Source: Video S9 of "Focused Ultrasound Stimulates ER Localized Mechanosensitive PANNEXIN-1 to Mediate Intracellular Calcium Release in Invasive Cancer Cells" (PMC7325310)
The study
The authors apply focused ultrasound to cultured human cells, image intracellular calcium, and test whether the membrane channel PANNEXIN1 (PANX1) plays a part.

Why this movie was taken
It is one of three HEK 293T movies with different transfected constructs: dsRED control (S8), mutant PANX1 (S9, this one) and full-length wild-type PANX1 (S10). The mutant consists of residues 1–89, lacks the normal C-terminal part and is fused to mRFP. Cells are loaded with Fluo-4 AM, a calcium dye (brighter when calcium rises), shown in greyscale. Single panel, widefield epifluorescence, 4× magnification, 1 frame per second for about 240 s. A 46-MHz transducer delivers ultrasound from 50 to 200 s. No scale bar is visible.

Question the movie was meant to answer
How does calcium fluorescence in cells carrying this construct behave before, during and after the ultrasound period, and where in the field?

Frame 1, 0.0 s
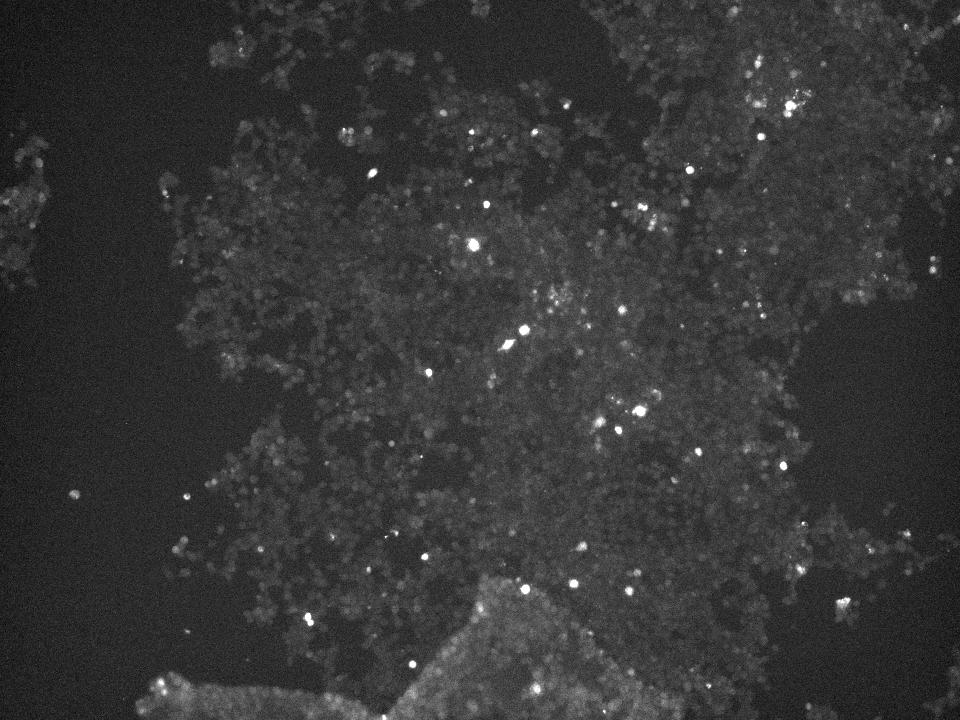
HEK 293T cells, a human kidney-derived line, are at rest here, 50 s before ultrasound begins. Like other cells, they keep cytosolic calcium near 100 nM by pumping it out across the plasma membrane and into the endoplasmic reticulum, so an opened channel or store release can raise it within seconds. Fluo-4 reports that rise.

Full-length PANX1 forms large membrane channels that can release ATP; in many cells, this ATP acts on purinergic receptors of the same cell and its neighbours, spreading calcium signals. Residues 1–89 lack most of the channel and probably cannot form a normal pore alone, although in breast cancer cells this truncation increased ATP release through full-length PANX1. The experiment asks whether cells given this fragment respond to ultrasound, and whether any response stays local or spreads.

Most cells form a patchy, dim sheet, consistent with low resting calcium. Scattered single cells, many rounded, are already very bright; they are probably damaged and calcium-loaded or heavily dye-loaded, though spontaneous activity cannot be excluded from one frame. Along the lower edge the sheet has probably lifted and folded, so stacked cells look brighter without necessarily holding more calcium. The mRFP tag is not shown, so transfected cells cannot be identified.

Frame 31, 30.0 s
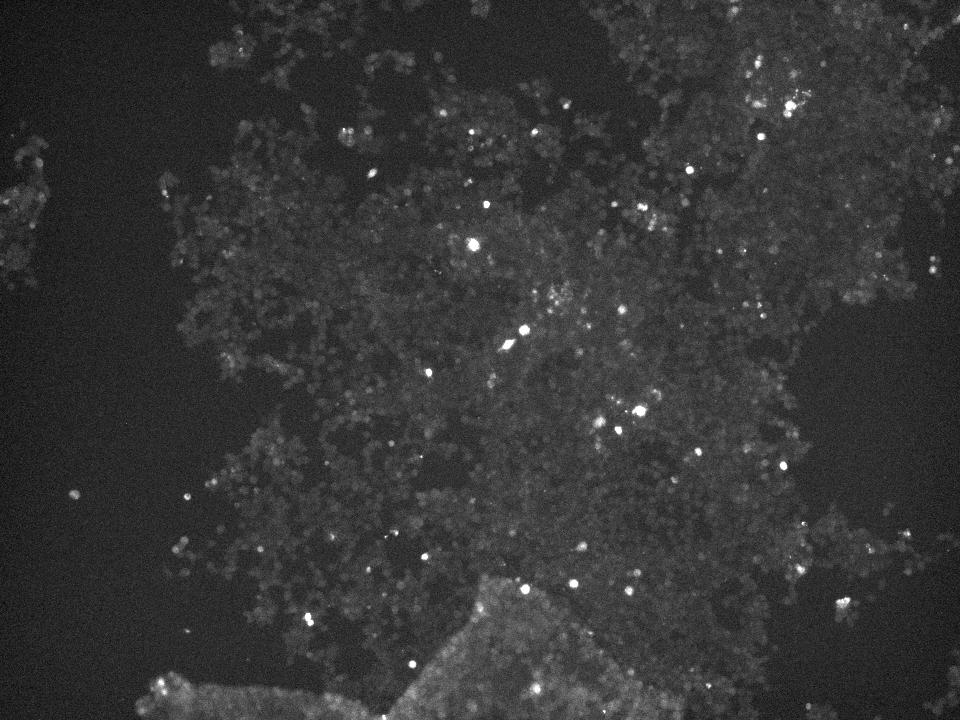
The sheet holds its resting calcium steady through these 30 s, still 20 s before ultrasound. Fluo-4 stays dim across almost all cells, with no spreading wave, so calcium pumping and leak are probably in balance. One cell near the sheet's far right edge is an exception: it brightens at about 9 s, peaks near 12 s and is dim again by about 20 s, while its neighbours do not follow. With no ultrasound yet, this is a spontaneous calcium rise, probably brief store release or influx followed by clearance. Such pulses are rare here, which makes this a usable baseline and sets the background against which later single-cell flashes must be judged. It does not show whether the fragment is active, because a construct can be silent until the membrane is stimulated.

Nearly all the scattered bright cells stay bright and in place, which favours lasting calcium overload or heavy dye loading over brief spikes. An elongated cell in the gap at the upper-left margin of the sheet dims gradually. It may be clearing calcium or losing dye, and its neighbours do not change with it.

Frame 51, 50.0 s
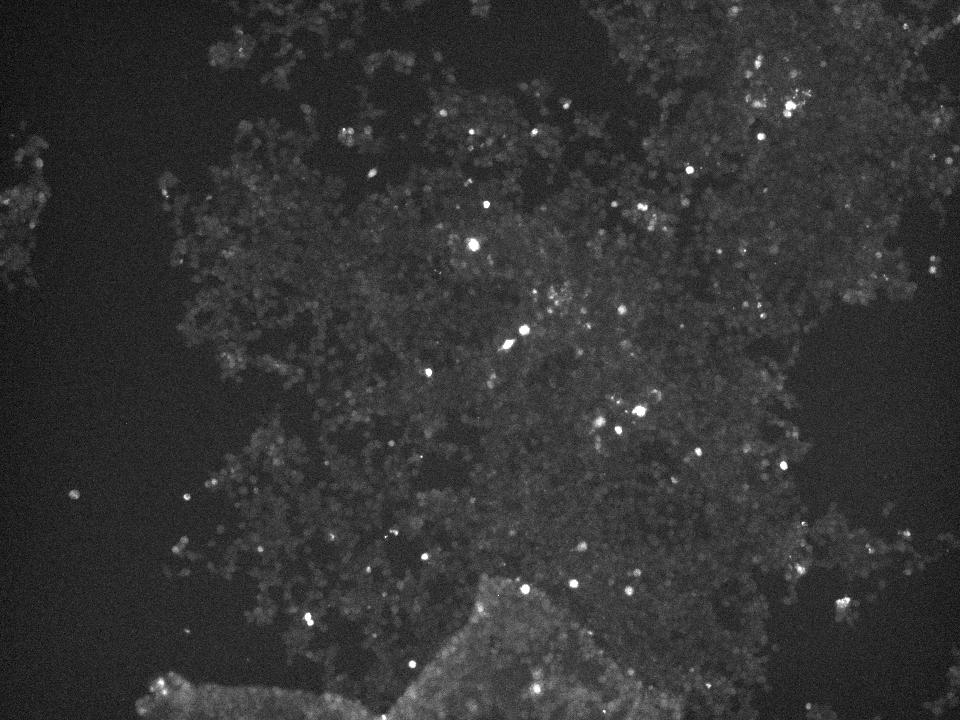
The sheet reaches the start of ultrasound still at rest: Fluo-4 stays low across the cells, with no new flashing cell and no spreading front. The whole 50 s before stimulation is therefore a steady baseline at the times sampled, and a later rise confined to one region would be hard to put down to spontaneous drift. The flat signal at 50 s says nothing yet about responsiveness, because the stimulus is only now beginning, and any ATP release, receptor activation and store release would probably need seconds to build into a visible calcium rise.

The bright rounded cells hold their signal, further supporting lasting calcium overload or heavy dye loading. The elongated cell in the upper-left gap continues to fade slowly while its neighbours stay unchanged. Its steady decline fits gradual dye loss or slow calcium clearance, and Fluo-4 alone cannot separate these. Either way, it is not passing a detectable calcium signal to other cells.

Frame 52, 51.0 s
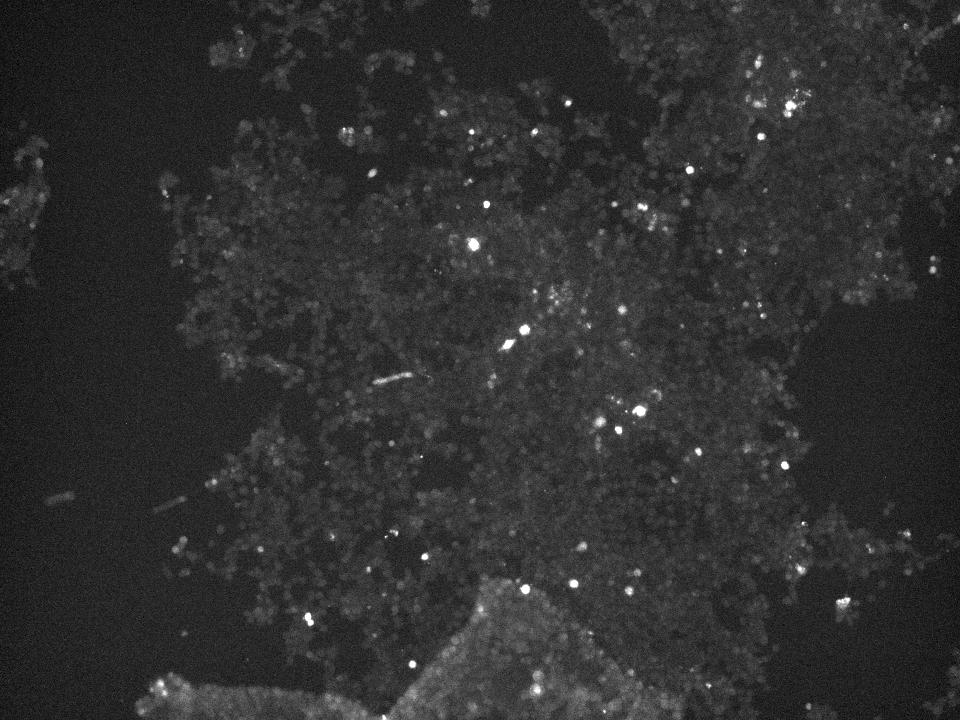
The ultrasound has begun to act mechanically, before any calcium response appears. Within one second, three bright rounded cells, two in the cell-free area beyond the sheet's left margin and one lying over the sheet, slide the same way, outward past that margin, and smear into streaks during the exposure. A pressure wave pushing on fluid probably sets up acoustic streaming, which drags loose cells along; direct radiation force may add to this. The streaks are therefore moving cells, not calcium signals travelling between neighbours.

These three cells were barely attached, which fits the idea that some of the bright cells are damaged or dying. Most others hold their positions, but a bright cell beside the gap at the top of the sheet jerks outward by about a quarter of a cell width and stays tethered, so the force also strains attached cells.

Sheet cells show no calcium rise. Fluo-4 light drops by about a tenth over mid-sheet, but it also drops over empty dish, so this is an optical or medium effect, not calcium falling. One second is too short to call these cells unresponsive.

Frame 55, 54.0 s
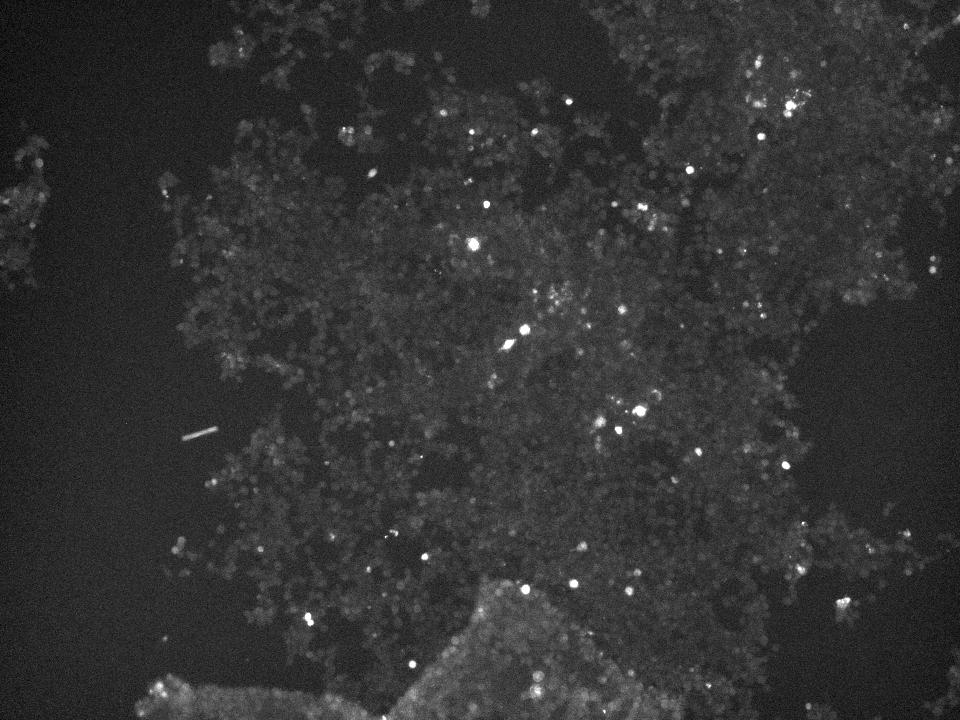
Four seconds into ultrasound, the sheet cells still hold calcium near rest: Fluo-4 shows no new responding cell, patch or front, even along the path of the drifting cell. Any force on the membrane has not yet opened enough channels, or released enough stored calcium, to be detected. A slower build-up through ATP and its receptors remains possible.

The fluid, meanwhile, keeps moving. The loose cell that lay over the sheet travels past the margin into the cell-free area at a fairly even pace, slowing slightly, while the other two leave the field. A small particle nearby creeps the same way about ten times more slowly. This sustained, shared direction supports acoustic streaming over a single push at switch-on; the slow particle probably lies closer to the dish surface, where flow is weaker, or drags on it. Such flow could also carry released ATP downstream, so a later response's direction would need careful reading.

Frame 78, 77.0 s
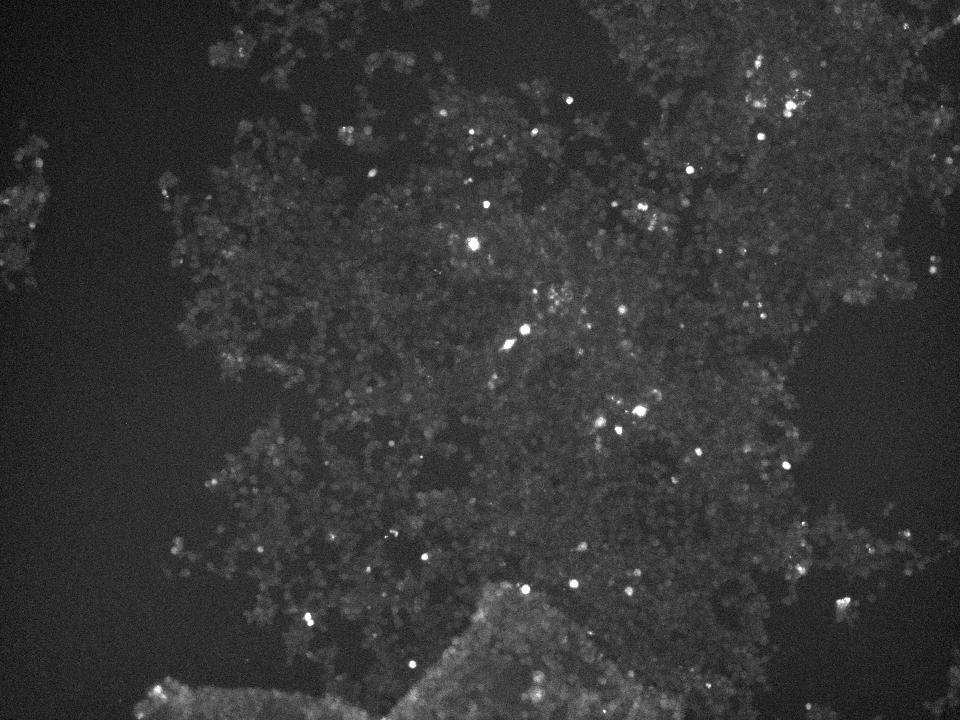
Twenty-seven seconds into ultrasound, the sheet still keeps its calcium close to rest: Fluo-4 shows no local patch or travelling front. Only one mid-sheet cell has clearly crept up, rising from about 55 s; it flickered slightly before the stimulus, so this may be spontaneous. Strong, immediate opening of a calcium channel in many cells now looks unlikely. HEK 293 cells are known to carry P2Y receptors, which usually trigger calcium release from the endoplasmic reticulum within seconds of ATP arriving. ATP near most cells has therefore probably not reached an effective level, perhaps because little is released, flow dilutes it or enzymes break it down. A delayed response is still possible, since two minutes of stimulation remain.

The loose cell and the slower particle have left the field, consistent with continuing streaming. Attached material is also being strained: the bright cell beside the upper gap and the rolled end of the folded layer have moved outward by roughly half a cell width, while mid-sheet cells stay within a fraction of a cell width. The flow thus removes loose cells and tugs at weakly held edges without visibly detaching the sheet.

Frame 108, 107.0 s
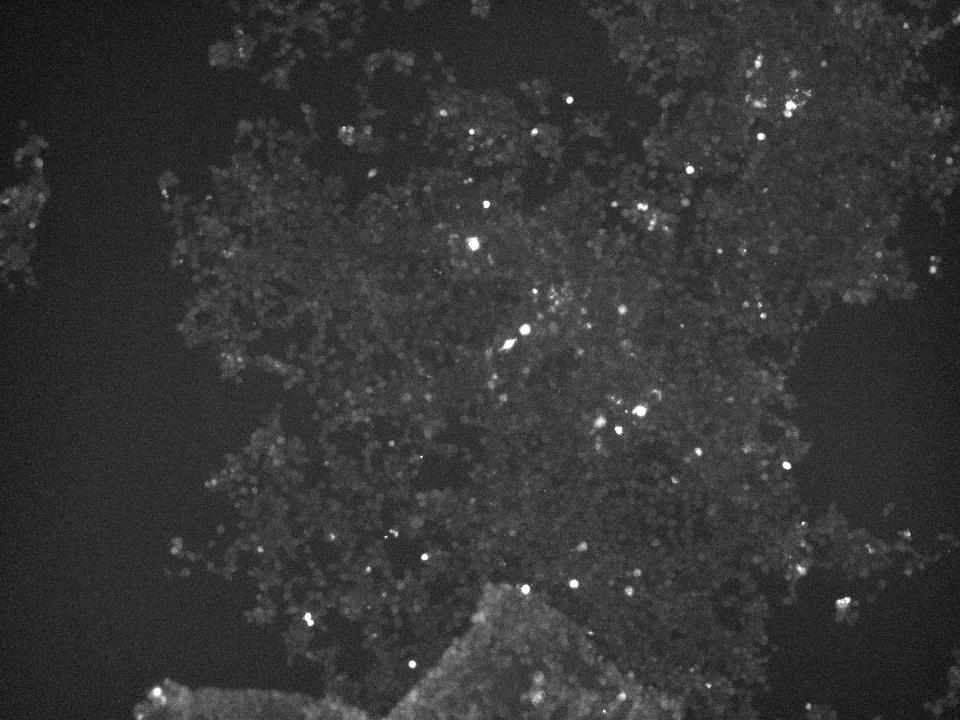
A few mid-sheet cells have now fired calcium pulses, about 35 to 40 s after ultrasound began. Three cells around and below the very bright pair start to brighten within several seconds of each other at about 83–90 s and peak near 97–101 s. By 107 s they are fading, while others close to the pair are starting to rise. They lie several cell widths apart, with silent cells between them, so no front crosses the sheet and gap-junction spread is an unlikely route. A rise and fall over 20–30 s fits store release or brief influx followed by pumping.

Mid-sheet produced no such pulse during the 50 s baseline or the first 30 s of ultrasound. Their gathering in time and place makes pure coincidence of spontaneous activity less likely. Probably a small fraction of cells in the most strongly exposed region is weakly sensitive; flow stress or slowly accumulating ATP could be the trigger, and Fluo-4 cannot say which. Most cells remain at rest.

Elsewhere, one cell toward the right and one in the folded layer also flash at about this time. The elongated cell in the upper-left gap keeps fading, continuing its pre-stimulus trend.

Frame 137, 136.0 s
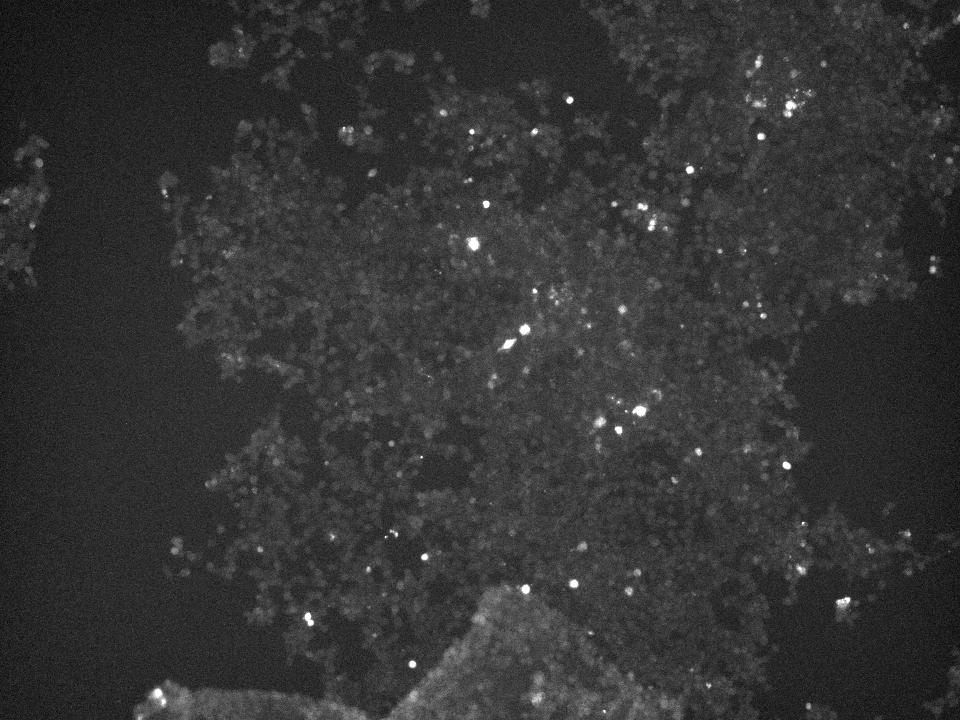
Mid-sheet cells take turns to raise calcium through this interval. Those that flashed first, below the very bright pair, are back at rest by about 125 s. Other cells nearby peak at about 110, 120, 124, 128 and 133 s, most for 15–40 s, and are mostly fading by 136 s. Over the 80–136 s period about eleven cells in this patch have pulsed, roughly three times the number expected if the pulses were scattered evenly over the sheet. Full recovery argues for store release or brief influx and clearance rather than membrane damage. The staggered timing, with silent cells between, means the patch is a loose cluster of separate responders, not a wave. Weak ultrasound sensitivity in a minority of cells is probably a better explanation than purely spontaneous activity, although whether those cells carry the fragment is not visible.

A different pattern appears in the small bright cluster in the upper right of mid-sheet: one cell rises from about 113 s to a plateau by 122–130 s and stays bright. A cell in the detached island beyond the left margin also begins to rise at about 125 s. The rest of the sheet remains at rest.

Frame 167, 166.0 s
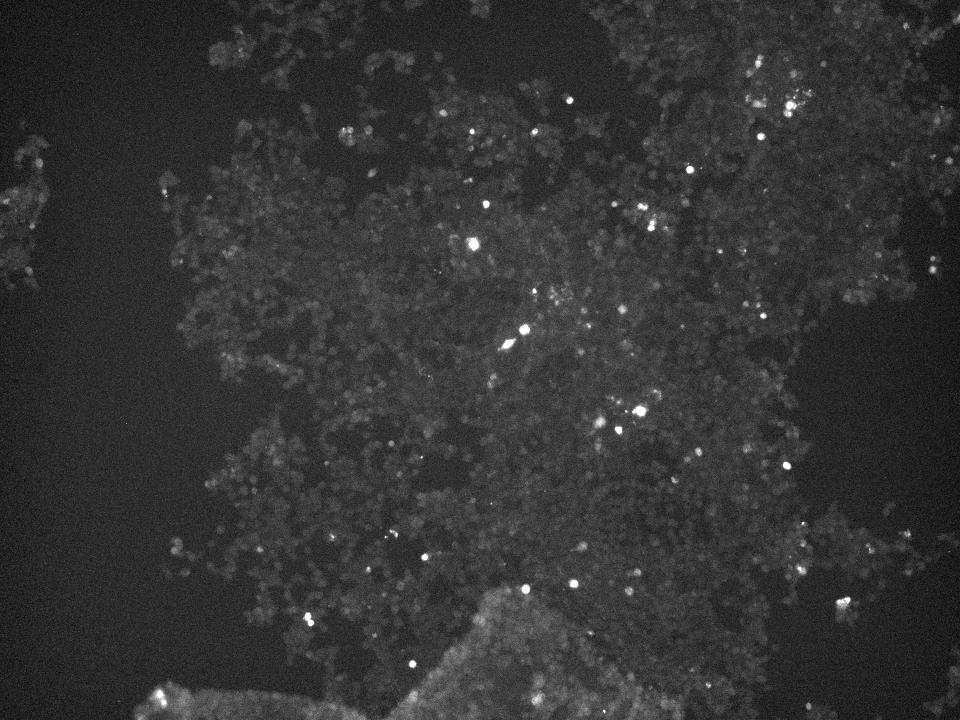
The mid-sheet activity dies down while ultrasound continues: two cells just below the earlier group pulse at about 144 and 149 s, but the patch does not refill. Two single cells farther out, one toward the upper left and one toward the upper right of mid-sheet, each flash for about 20 s at 146–150 s and recover. Pulses are thus farther from mid-sheet on average than before, but they are too few to show real outward spread, and no front links them. The fall in activity under a steady stimulus suggests responders desensitise, run down their stores or become refractory, though a spontaneous lull is possible.

The cell in the upper-right cluster stays bright for more than 40 s, which is long for a single store-release spike, so it probably has sustained calcium entry or weakened clearance. The island cell that began rising earlier also reaches a plateau. Neither recruits its neighbours. Most of the sheet is still at rest, so gradual membrane failure is unlikely.

The folded layer and its rolled end have been pushed outward by up to about one cell width, while mid-sheet cells hardly move; the strain alone is not flooding those attached cells with calcium.

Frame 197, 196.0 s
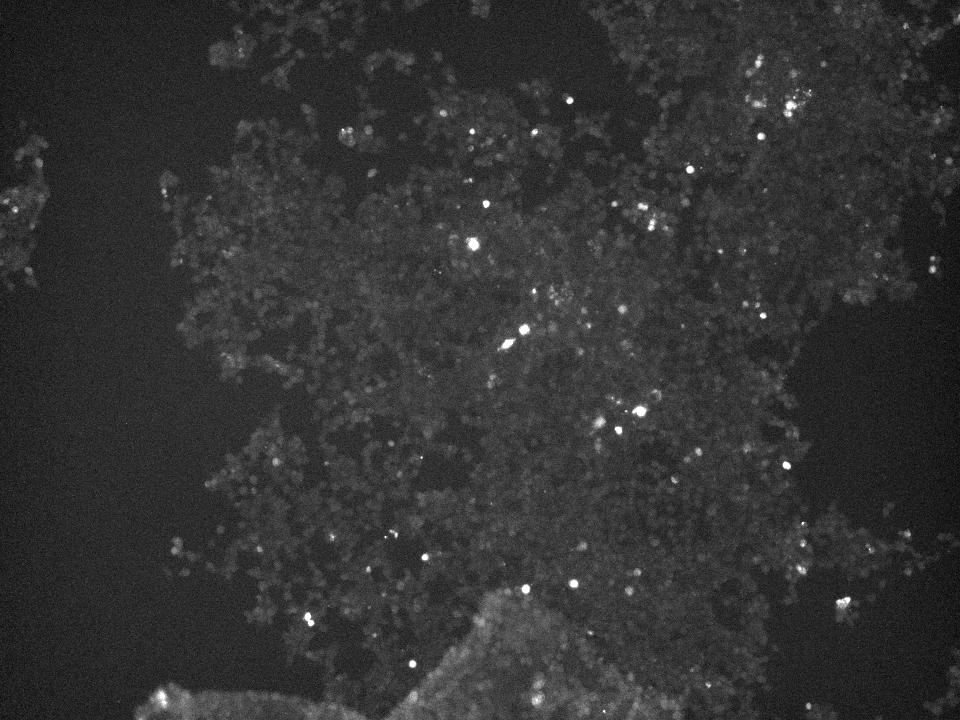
The sheet mostly keeps calcium near rest 146 s into ultrasound, with only 4 s left, and single cells continue to fire. A cell in the upper part of the sheet flashes at about 172 s, one beside the very bright pair peaks at about 182 s, and another near it, which had pulsed at about 110 s, fires again at about 193 s. A repeat pulse from the same cell shows that its stores and pumps recovered, which again points away from damage. These events are well separated in time, and no group or front forms.

Two cells begin longer rises late: one in the detached island beyond the left margin brightens sharply from about 190 s, near another island cell already on a plateau, and one in the lower-left lobe is clearly brighter by 196 s. Because they begin more than two minutes after switch-on and far from the mid-sheet patch, spontaneous entry or early damage is at least as likely as a direct response.

The cell in the upper-right cluster dims modestly as clearance catches up or dye leaves. The background glow has also drifted slowly over empty dish, so broad brightening at the left and dimming at the right are not calcium changes.

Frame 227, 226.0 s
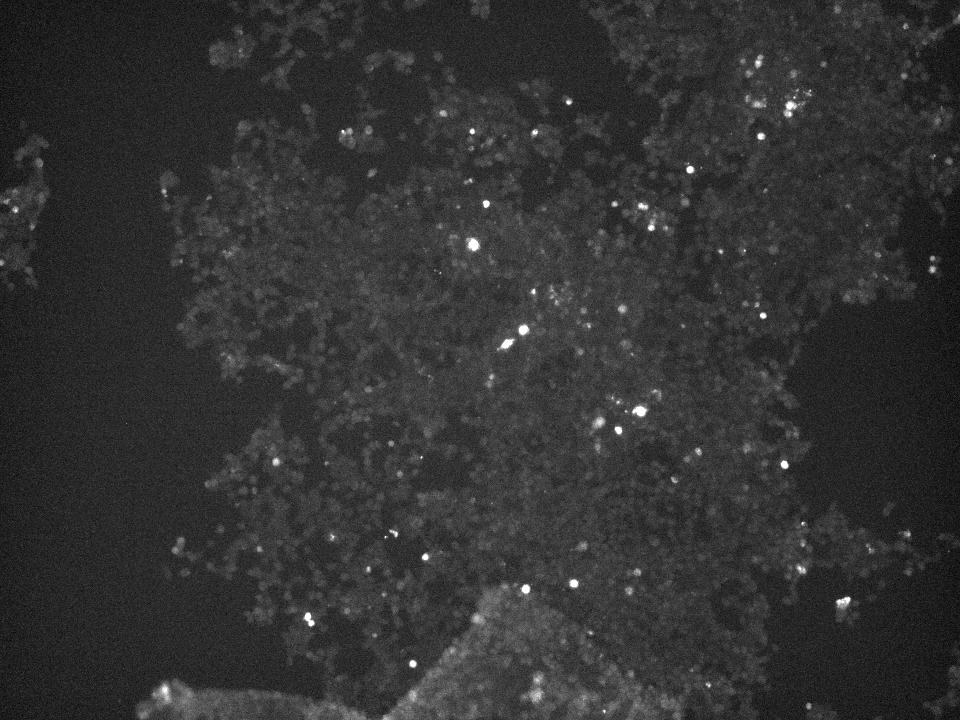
Switch-off at 200 s releases the mechanical strain at once, but produces no calcium rebound. The bright cell beside the upper gap and the folded layer begin moving back toward mid-sheet within a second or two, and by 226 s have recovered only part of their outward shift. This step at both ends of the stimulus ties the displacement to ultrasound; the partial recoil suggests stretchy attachments that have also slipped or crept.

Mid-sheet shows only one weak pulse, at about 204 s, as the force ends. No group or front forms, so stopping the stimulus neither triggers a response nor unmasks one it was suppressing.

Individual cells follow their own courses. The lower-left lobe cell keeps brightening, reaching well over its level at switch-off, so ongoing ultrasound is not needed for its calcium gain; a leaking membrane or sustained entry would fit. The brighter island cell peaks just after switch-off and slowly declines, while its neighbour on the long plateau falls from about 205 s. Whether the end of force helped the second cell recover cannot be told from one cell. In the upper-right cluster the long-lit cell continues to dim.

